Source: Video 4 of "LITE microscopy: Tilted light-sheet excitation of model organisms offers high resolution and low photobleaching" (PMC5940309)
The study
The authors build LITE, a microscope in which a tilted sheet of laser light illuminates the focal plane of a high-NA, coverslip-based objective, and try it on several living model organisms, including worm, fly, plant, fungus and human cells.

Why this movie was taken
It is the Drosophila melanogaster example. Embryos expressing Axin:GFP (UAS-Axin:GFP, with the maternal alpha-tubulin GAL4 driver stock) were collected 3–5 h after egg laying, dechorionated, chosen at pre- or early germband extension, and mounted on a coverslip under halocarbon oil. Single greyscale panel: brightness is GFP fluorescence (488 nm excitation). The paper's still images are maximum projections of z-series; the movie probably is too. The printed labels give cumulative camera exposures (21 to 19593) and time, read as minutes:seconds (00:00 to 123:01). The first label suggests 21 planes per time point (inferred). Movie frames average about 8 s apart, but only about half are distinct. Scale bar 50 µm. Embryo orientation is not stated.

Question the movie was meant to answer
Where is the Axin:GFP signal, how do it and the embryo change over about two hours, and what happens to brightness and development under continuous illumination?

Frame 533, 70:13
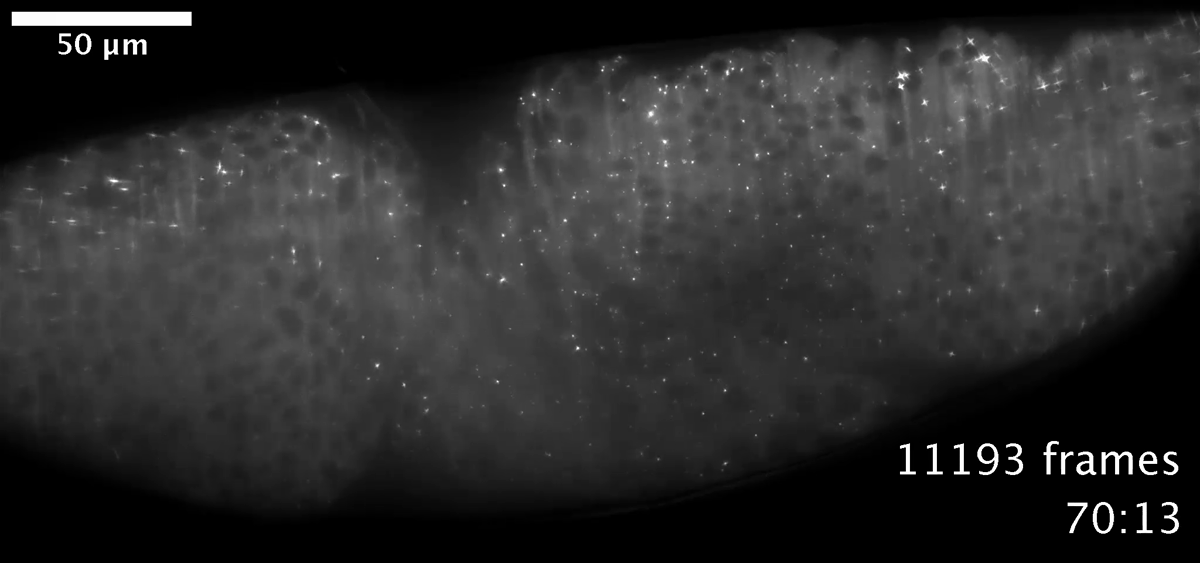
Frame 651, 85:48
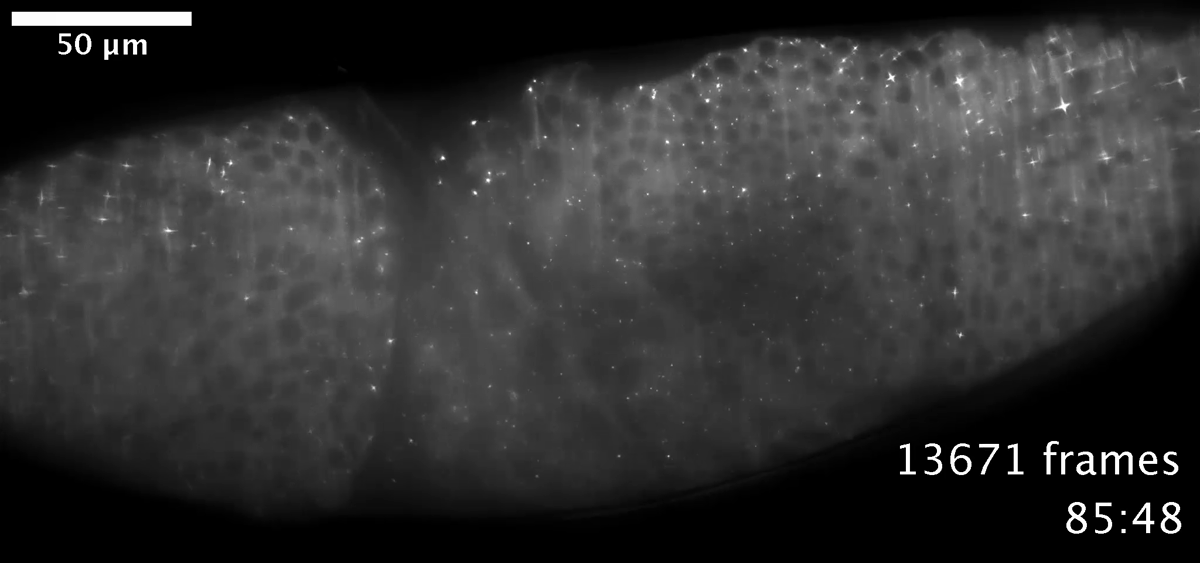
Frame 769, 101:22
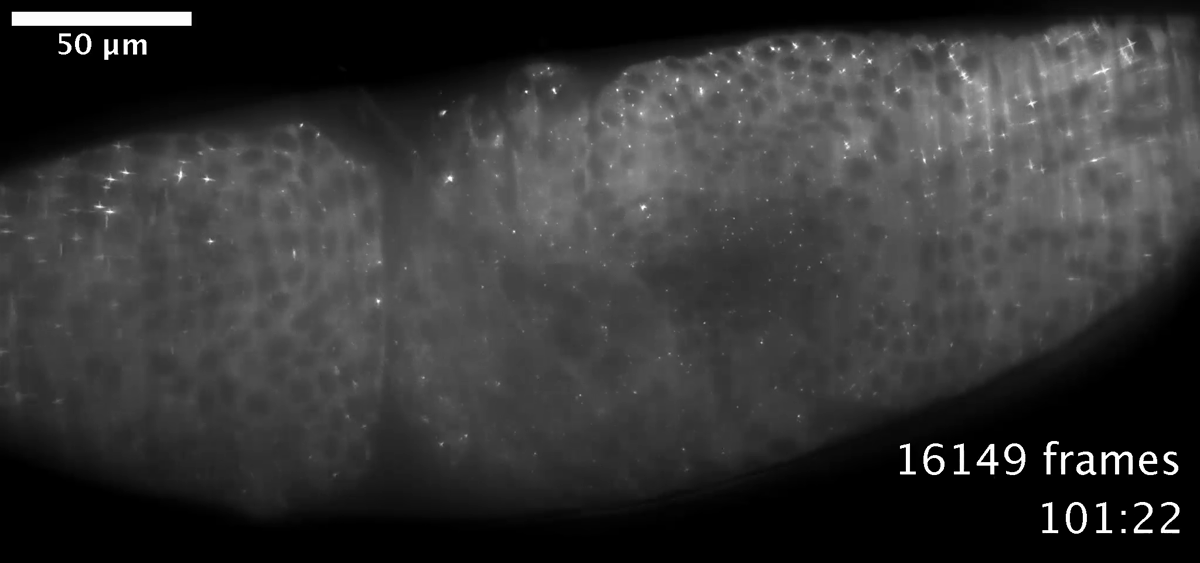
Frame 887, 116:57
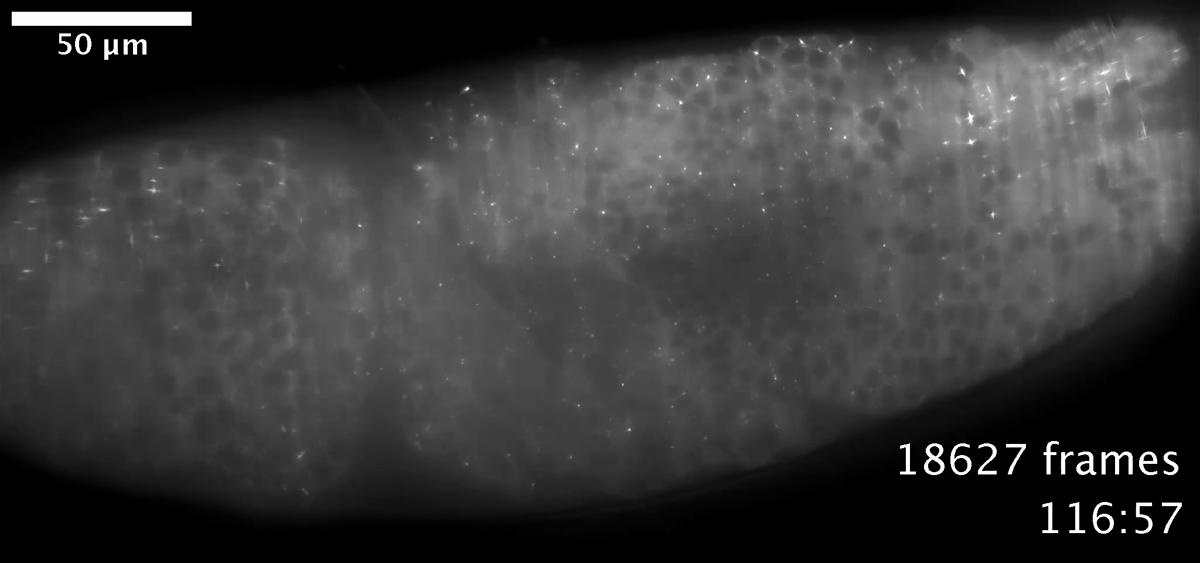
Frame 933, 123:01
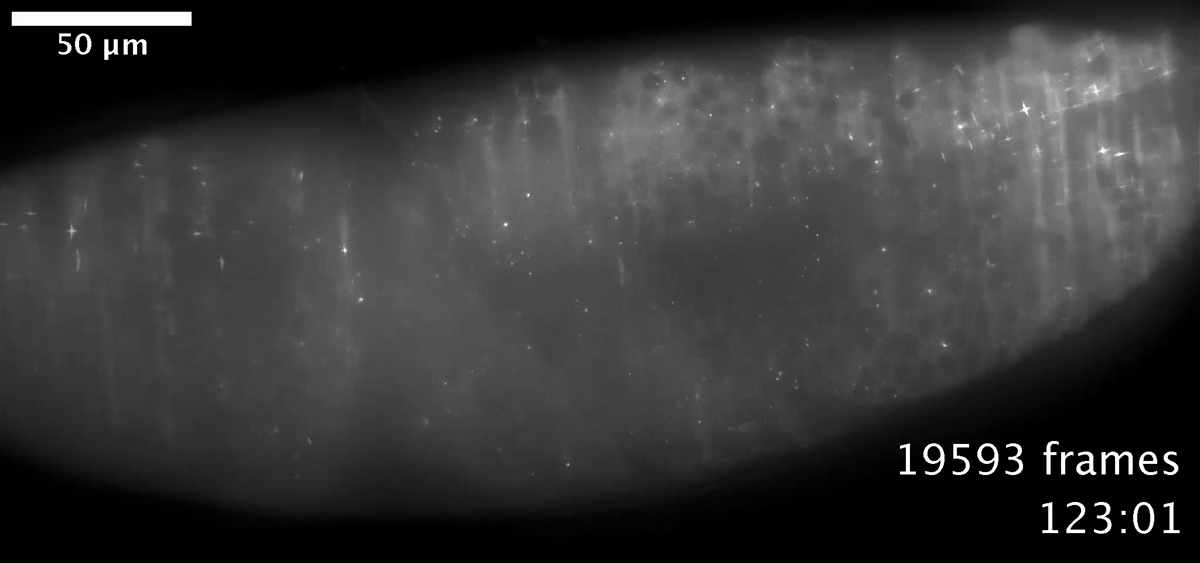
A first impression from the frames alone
A continuous head-trunk groove becomes clear late, after the earlier notch has narrowed. The notch opens wide by about 13 min and is narrowed by about 39 min. From about 75 min the head margin retreats and rounds, and a groove then runs across the whole flank until about 112 min. Its start coincides with the end of the tailward flank slide at about 74 min, suggesting a shared mechanical switch. A cephalic furrow normally forms at gastrulation and lasts about 90 min (PMC12527943). This could be a second sharpening event, a later segment boundary, or a furrow kept open by mounting, light or Axin overexpression, which should dampen Wingless signalling.

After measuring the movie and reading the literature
Late head-trunk groove, briefly glimpsed earlier
In one fly embryo a groove between head and trunk shows right across the visible side from about 90 to 107 minutes, but a similar line at the same border was glimpsed near 17 minutes, so it may be an old fold or the edge of the head coming back into view and not a new structure.

What cannot be tested comes first: this is one embryo in one movie, the z-stack is not available, and no control or second fly movie exists. Groove depth, cause, and the effects of light, mounting or Axin are therefore open.

The late groove is seen. A dark-line filter that follows the head-trunk border, compared with four equal windows elsewhere, finds a line in all four bands of the flank in 15 of 20 samples between 90 and 111 min, in 0 of 20 between about 69 and 90 min, and in 0 of 35 between 32 and 69 min. From about 69 min only the lower flank stands out. So the first reader's 75 min is right for the lower part and about 15 min early for the full line. By eye the same is visible. The measure is imperfect: a neighbouring head window passes in 18 of 98 samples, though three other windows never do, and a simple depth measure fails in the middle of the flank.

A similar line was there before. At 16-18 min it runs from notch to notch by eye; 14 of 15 samples are above background in every band and 4 of 15 pass the strict test. It fades within minutes. That argues against a wholly new structure, but nothing follows one fold through the gap.

Motion is suggestive. From 74 to 111 min trunk beside the groove moves headward 60-68 pixels while head interior moves 11-17, and the upper head margin retreats about 19 um; the lower margin hardly moves. Infolding, doming and rolling all fit. The trunk turns round at 67-78 min, before the full groove, so a shared switch is not supported. Late fading is at least partly defocus.

My reading, inferred, is a cephalic furrow or its remnant coming back into view as the edge of the domed head beside the amnioserosa, about 55%. The nearest paper opened says this furrow lasts about 90 min, another that it leaves no trace. A genuine second infolding stays possible. A parasegmental groove is unlikely given Wingless dependence and Axin level.

The source paper's Fig. 5D inset shows the late groove without describing it in the passages read. What remains new is a visibility sequence in one embryo: low interest until stacks are resliced.

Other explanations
(a) Genuine second infolding, 25%. For: 0 of 55 samples in frames 241-679 against 15 of 20 in 680-841 at near-constant head sharpness up to about frame 780; trunk moves headward 60-68 px while head interior moves 11-17. Against: projected motion cannot separate infolding from rolling or doming; an earlier line exists; the lower groove hardly moves. Needs reslices.
(b) Focus or projection only, 12%. For: z-range 11.5 um; end is defocus. Against: no sharpness step at onset; upper margin and trunk positions change.
(c) Parasegmental or segmental groove, 5%. For: parasegmental grooves form from mid-stage 10 (PMC5964650). Against: those are shallow, serial and absent in wingless mutants; maternal Axin:GFP at 8-9 fold strongly inhibits Wingless outputs (PMC5912785); one groove seen.
(d) Furrow kept open by Axin, light or mounting, 3% as main cause; wholly untested, no control.
'Shared switch at 74 min': not supported. Trunk turn is at 67-78 min, the full groove at about 90 min; margin-retreat onset cannot be dated. The lower groove does strengthen during 521-637, so a link there is not excluded.

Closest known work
Nearest: PMC12527943 (opened in part): the cephalic furrow forms at about 33% egg length and persists about 90 min before full retraction. Same: head-trunk border of a gastrulating fly embryo. Differs: here a full line at 17 min, none at 32-89 min, and again at 90-111 min of a movie that starts after gastrulation onset; temperature unstated. What is left as new is only this visibility sequence in one embryo.
PMC12527948 (opened in part): furrow spans the lateral surface, unfolds leaving no trace; ectopic folds near the border about 20 min after gastrulation in btd and eve mutants. Different time and genotype.
PMC11234378 (opened in part): horseshoe amnioserosa of spindle-shaped cells at stages 10-11; analyses away from the head.
PMC3605435 (opened in part): cephalic furrow used as a landmark at stage 9; no timing of its loss.
PMC5964650 (opened in part): parasegmental grooves, absent in wingless mutants.
PMC5912785 (opened in part): maternal Axin:GFP inhibits Wingless; passages returned do not discuss this groove.

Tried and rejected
Brightness-trough depth was not above the trunk null at mid flank. Free path tracing followed head texture at times. Blob-size comparison failed even in head where nuclei are visible, so not counted. One script gave no output, one ended in an API error after its sharpness table. Fixed windows gave 84 min for the mid flank; following the moving border gave about 90 min for all bands, and my first-draft claims of an 84 min onset and of a 66/69/71/84 min sequence were dropped as finer than the data allow. Frame differences jump every 30 frames, probably video key frames. Head zigzag not pursued. Searches 9, 14, 15, 20, 21, 27, 28, 33, 38 showed no two-phase cephalic furrow in titles and openings; classical atlases were not accessible.

